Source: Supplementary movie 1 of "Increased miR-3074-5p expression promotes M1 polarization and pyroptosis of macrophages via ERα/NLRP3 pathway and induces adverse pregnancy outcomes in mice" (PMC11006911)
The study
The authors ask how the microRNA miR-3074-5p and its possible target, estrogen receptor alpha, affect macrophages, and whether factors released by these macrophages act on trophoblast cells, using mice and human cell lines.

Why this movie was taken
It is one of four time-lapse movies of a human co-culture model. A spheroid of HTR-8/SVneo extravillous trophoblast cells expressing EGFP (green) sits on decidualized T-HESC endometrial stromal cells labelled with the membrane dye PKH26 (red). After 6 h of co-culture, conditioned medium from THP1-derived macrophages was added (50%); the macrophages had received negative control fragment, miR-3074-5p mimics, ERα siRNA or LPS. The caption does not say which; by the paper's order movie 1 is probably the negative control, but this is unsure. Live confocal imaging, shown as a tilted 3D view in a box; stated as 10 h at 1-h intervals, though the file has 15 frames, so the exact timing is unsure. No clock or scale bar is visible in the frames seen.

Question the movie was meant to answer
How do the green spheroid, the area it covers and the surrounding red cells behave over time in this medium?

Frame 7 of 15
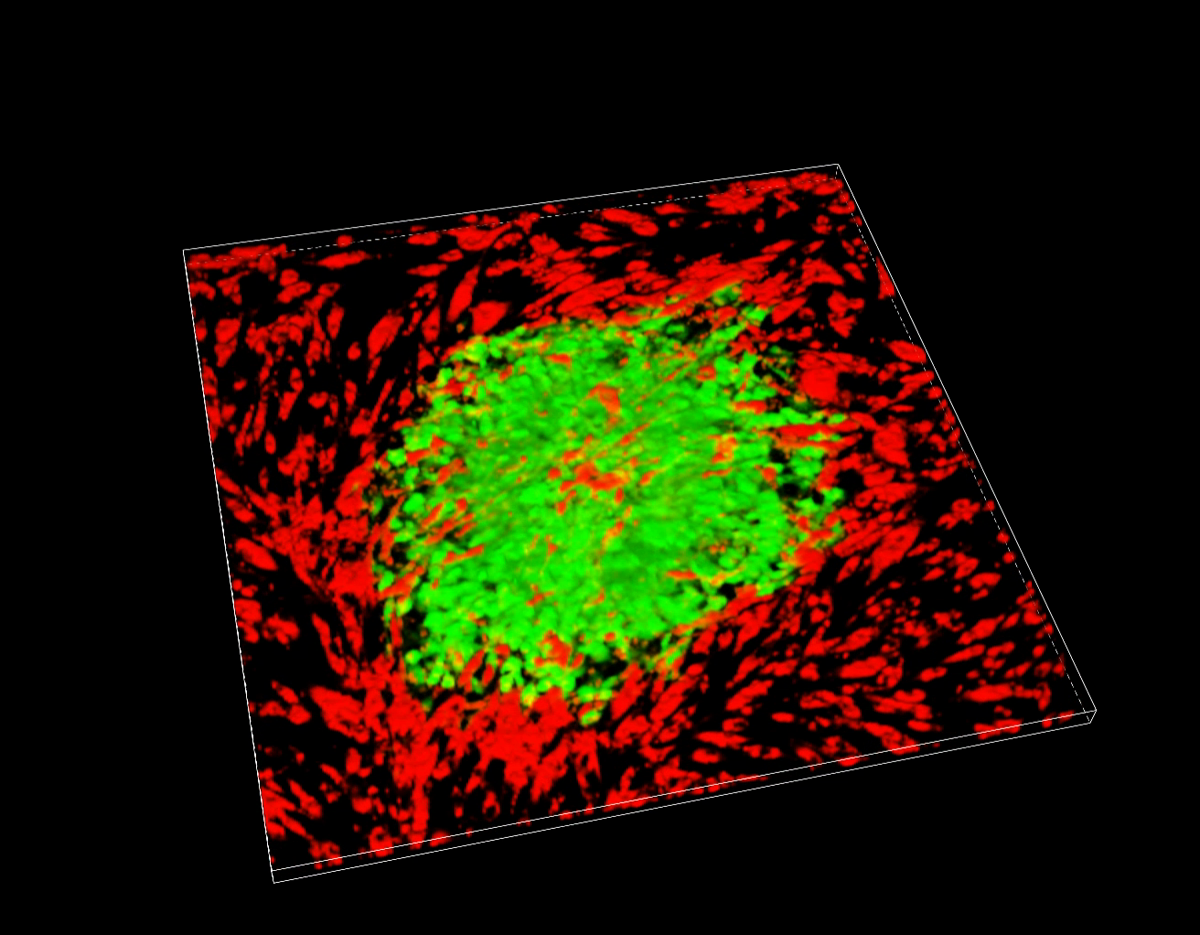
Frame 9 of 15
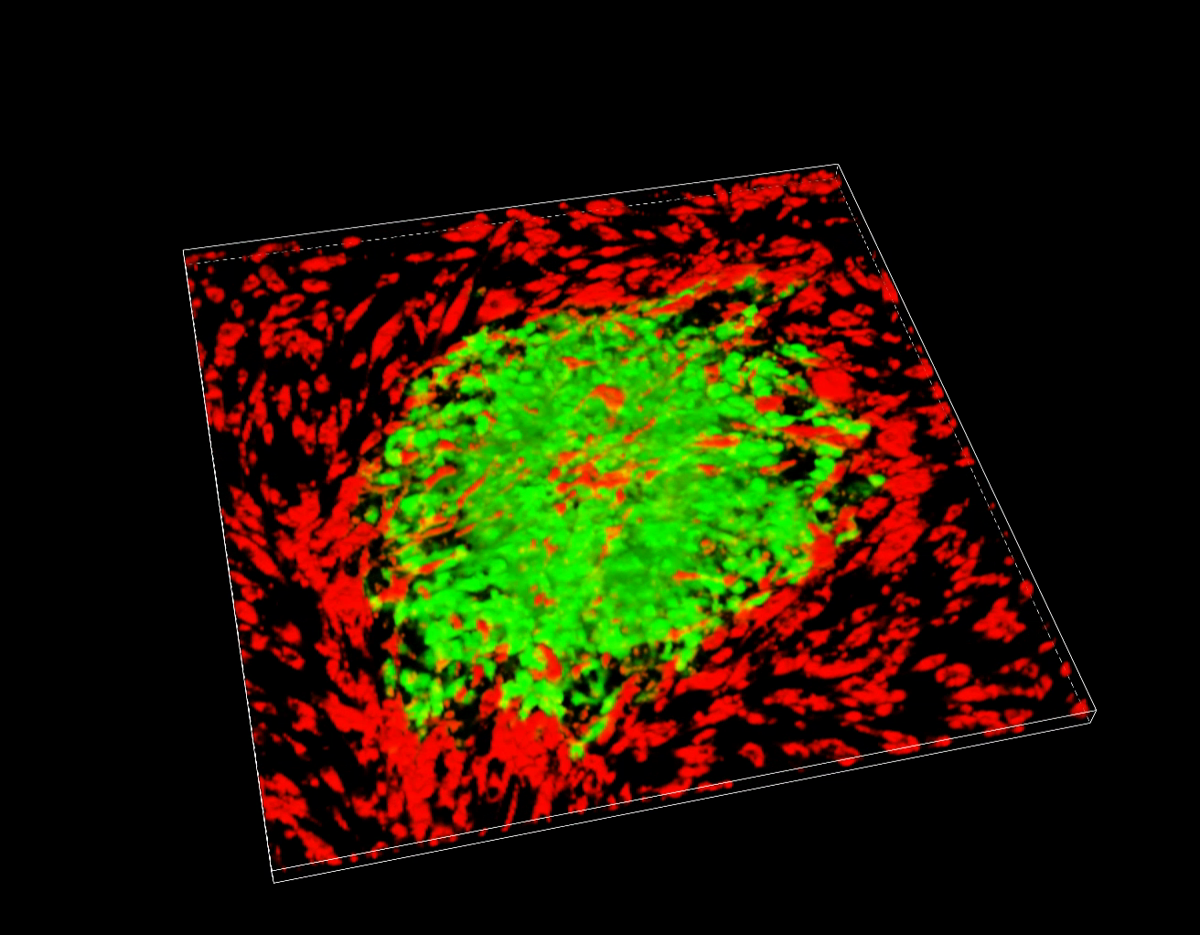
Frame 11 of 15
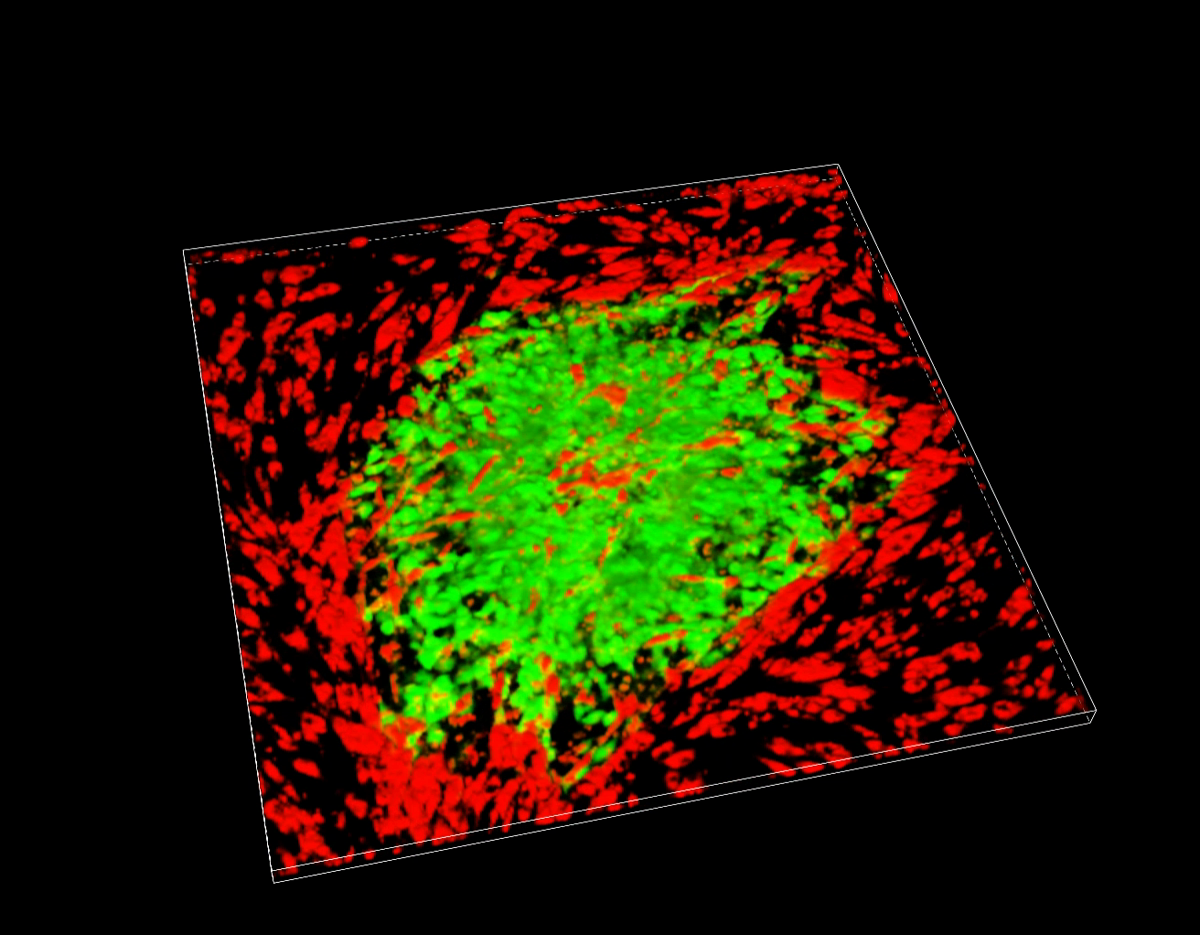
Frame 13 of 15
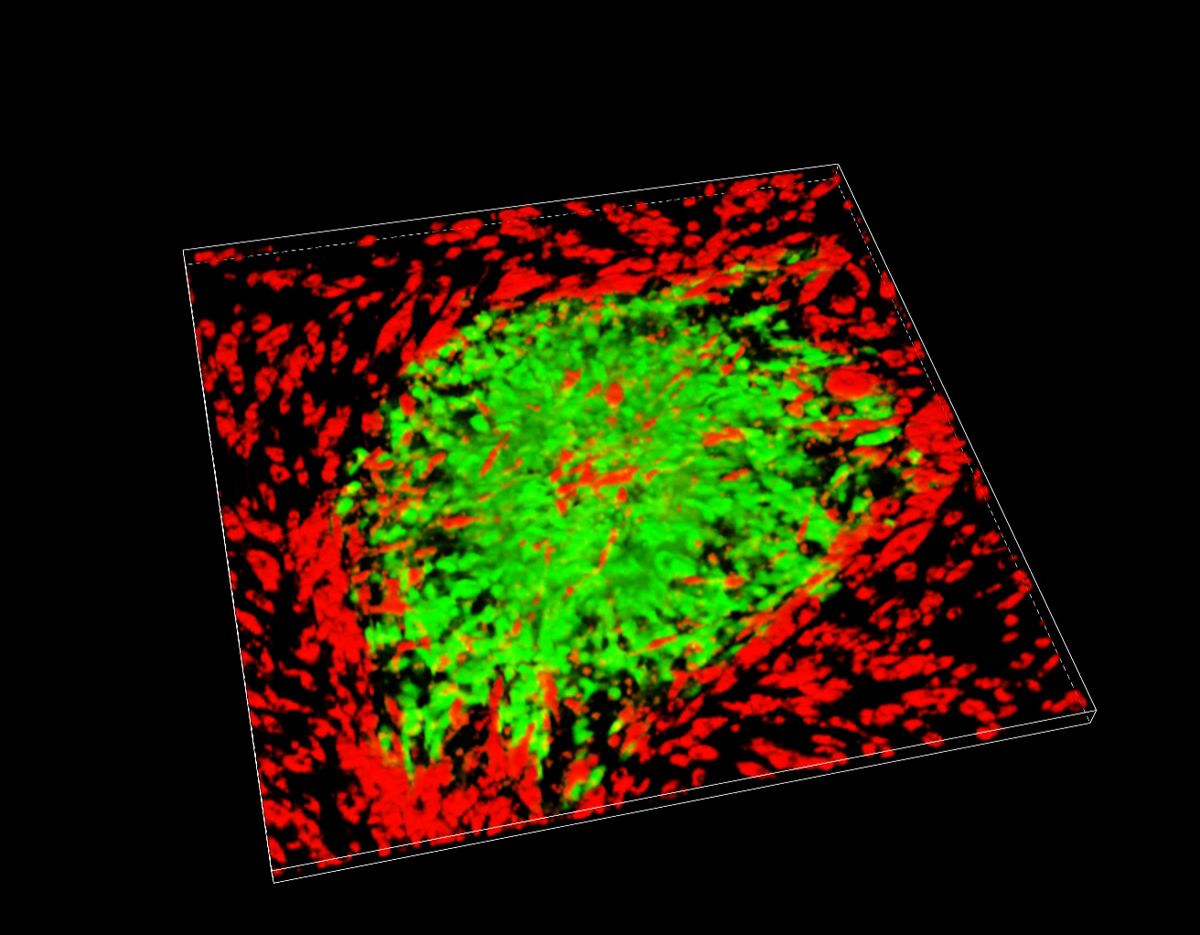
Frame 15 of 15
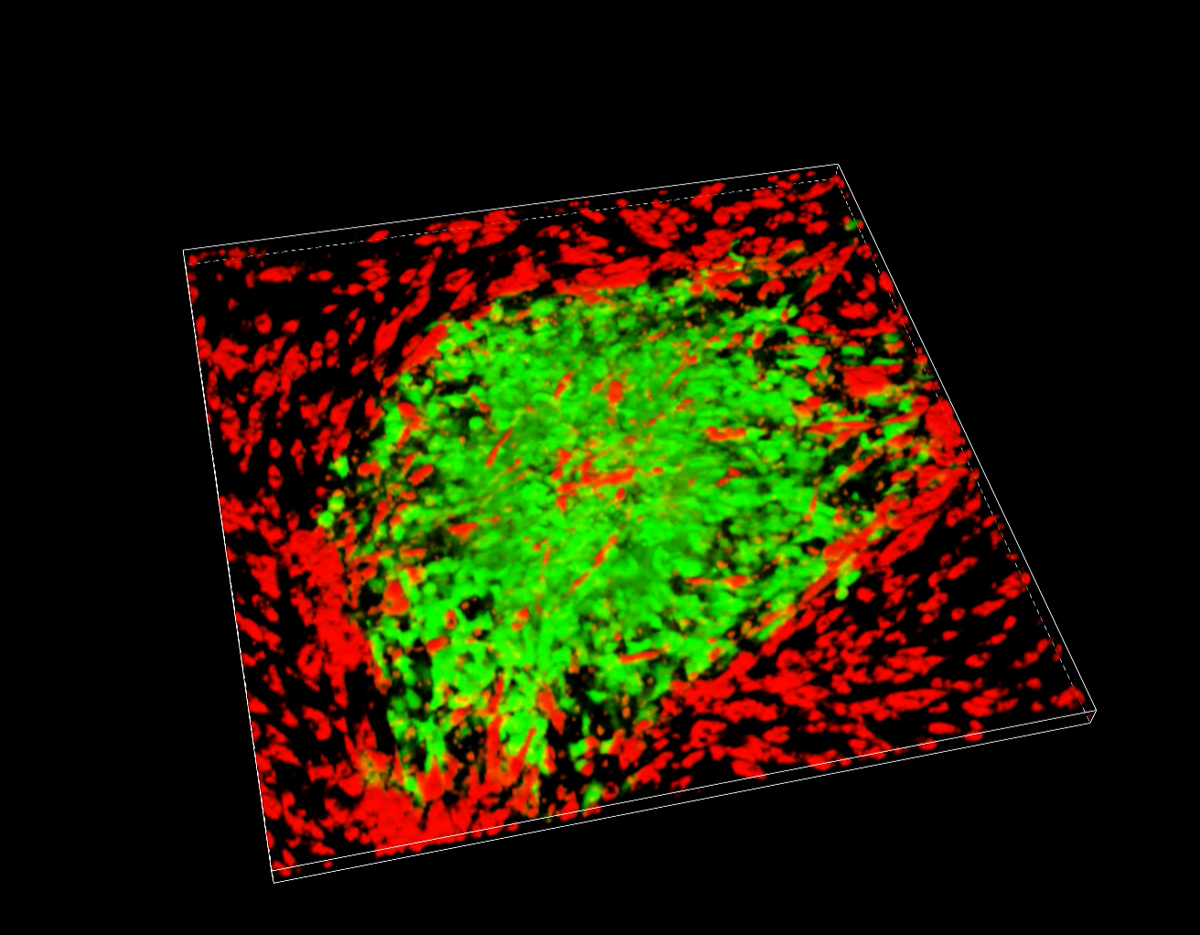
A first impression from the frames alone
Trophoblasts pass a condensed stromal band one or a few cells at a time. The band closes by frame 11. EGFP signal then appears inside it, next as an elongated cell on its outer face, and last as a small cluster on open ground beyond it, while most of the adjacent edge stays behind. The sequence suggests rare leaders open a local passage that a few cells follow (inference). The tilted projection cannot exclude passage over or under the band.

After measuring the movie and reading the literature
A few trophoblasts slip past a stromal band
Over the last few frames a small green group, one to three placental-type cells, appears beyond a strip of aligned womb-lining cells where that strip looks thin, but similar escapes are seen elsewhere in this dish and in two of three sister movies, so it looks like ordinary scattering.

What cannot be tested comes first: the movie is one tilted projection without nuclei, so depth of passage, cell number and any active opening of the stroma are out of reach.

Decidual stromal cells become crowded and aligned along parts of the edge of a spreading trophoblast spheroid. The first reader saw trophoblasts pass one such band and proposed that rare leaders open a passage.

The event is present, as one traced crossing. On the lower-right border nothing green lies outside the band in frames 9-11. A thin streak enters a slit in the red at frame 12, an elongated cell lies on the outer face at 13, it swings outward at 14, and two touching green bodies stand outside at 15. Outer green area goes 0, 1, 285, 346, 456 px over frames 11-15, with zero to the right. Drift is negligible.

Two details change. The band was thin at the crossing beforehand: lowest red coverage lay in those columns in 4 of 4 frames 9-12. Yet no column was ever empty, so a true gap is not shown. And the neighbouring edge on the left advanced almost as far, its outer green reaching 342 px, with a thinner red strip still outside it by eye.

Green cells beyond a red border occur at 6 sites in 3 of 4 movies. A seam, gap or clump end is visible at 3 of these 6; at the others, including the upper-right band here, no prior gap is clear. Movie 4's long band mostly holds. Isolated green objects rise from first to last frame in 4 of 4 movies, but the count includes box-line pixels and falls late in movie 3.

The leader-follower reading is untested. The second body could be a follower, a daughter or a lobe, and coverage did not fall in the crossing columns afterwards. Passage over or under the sheet stays open (0.20). Treatment effects cannot be judged.

The paper measures outgrowth area only; Fig. 5B stills show scattered rim cells without comment. The nearest paper opened, PMC9485834, already segments 'escaped cells' outside the HTR8 front on decidual fibroblasts; leader-cell clearance of a monolayer is known for ovarian cancer spheroids. What remains new is only the setting: a passage at a thin place in a rim around a spheroid. I judge it ordinary scattering through thin places (about 0.60, inference), a new case of a known kind. The original z-stack with a nuclear marker would decide.

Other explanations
(a) Over or under the sheet, seen only in projection: 0.20. For: yellow mixing in frames 13-14, dim green under red elsewhere, red coverage never zero. Against: a dark slit in the red filled by green at frame 12. Needs z; cannot be run. (b) A specialised leader opens the band and others follow (first reader): 0.12. For: elongated cell first, then a second body, linked by signal, in 1 of 1 traced crossing. Against: site already thin; red coverage in crossing columns not lower afterwards (about 16-24 of 40 px in frame 11, 19-25 in frame 15); a follower cannot be told from division or a lobed cell; no leader marker. (c) Stromal cells move back past a slow trophoblast: 0.05. For: red cells do rearrange between frames. Against: the green front itself advances about 33 px while local red shift is at most about 2.3 px per step. (d) Cell from elsewhere or debris: 0.03. Against: nothing green outside in frames 9-11 and the signal first touches the band.

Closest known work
Nearest opened: PMC9485834 (passages). Fluorescent HTR8 invading decidualized endometrial fibroblasts, with stroma as a mechanical resistor; its analysis segments 'escaped cells' outside the main trophoblast region and tracks invasive forks. Same: cell type, decidual stroma, local forks, individual escape. What is left as new: only the setting, one traced passage at a thin place in a stromal rim around a spheroid; I did not see that in the passages read. PMC12373941 (passages): HTR8 spheroids on hESF and decidualized monolayers; deep invasive forks reported for HTR8 in hESF; decidualization raises resistance; extent measured. PMC6769856 (passages): KRT14+ leader cells of ovarian cancer spheroids clear a mesothelial monolayer; leader marker absent here. PMC3549986 and PMC3405140 (passages): decidual stromal cells engulf embryos or migrate towards spheroids; stromal side only. PMC10618488 (abstract only): contractile fibroblast capsule compresses cancer cells. PMC10869726 (abstract only): fibroblasts enwrap cancer spheroids under confinement.

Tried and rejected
Drift or splice: red shift at most 0.2 px per step over the field, frame differences steady at 8.8-9.7, no repeated frames. First object count and first rectification of the main movie discarded: wrong box corners and internal fragments counted; redone in a check with corners from a check. Counts still include box-line objects, so only direction is used. Leader-made widening: coverage did not fall in the crossing columns. Strict 'escape only at gaps': rejected, since 3 of 6 sites show no clear gap. Red and green display is saturated, so brightness was not used for depth. Treatment comparison rejected: one movie per condition, uncertain labels. Coverage was not measured at the five other sites.

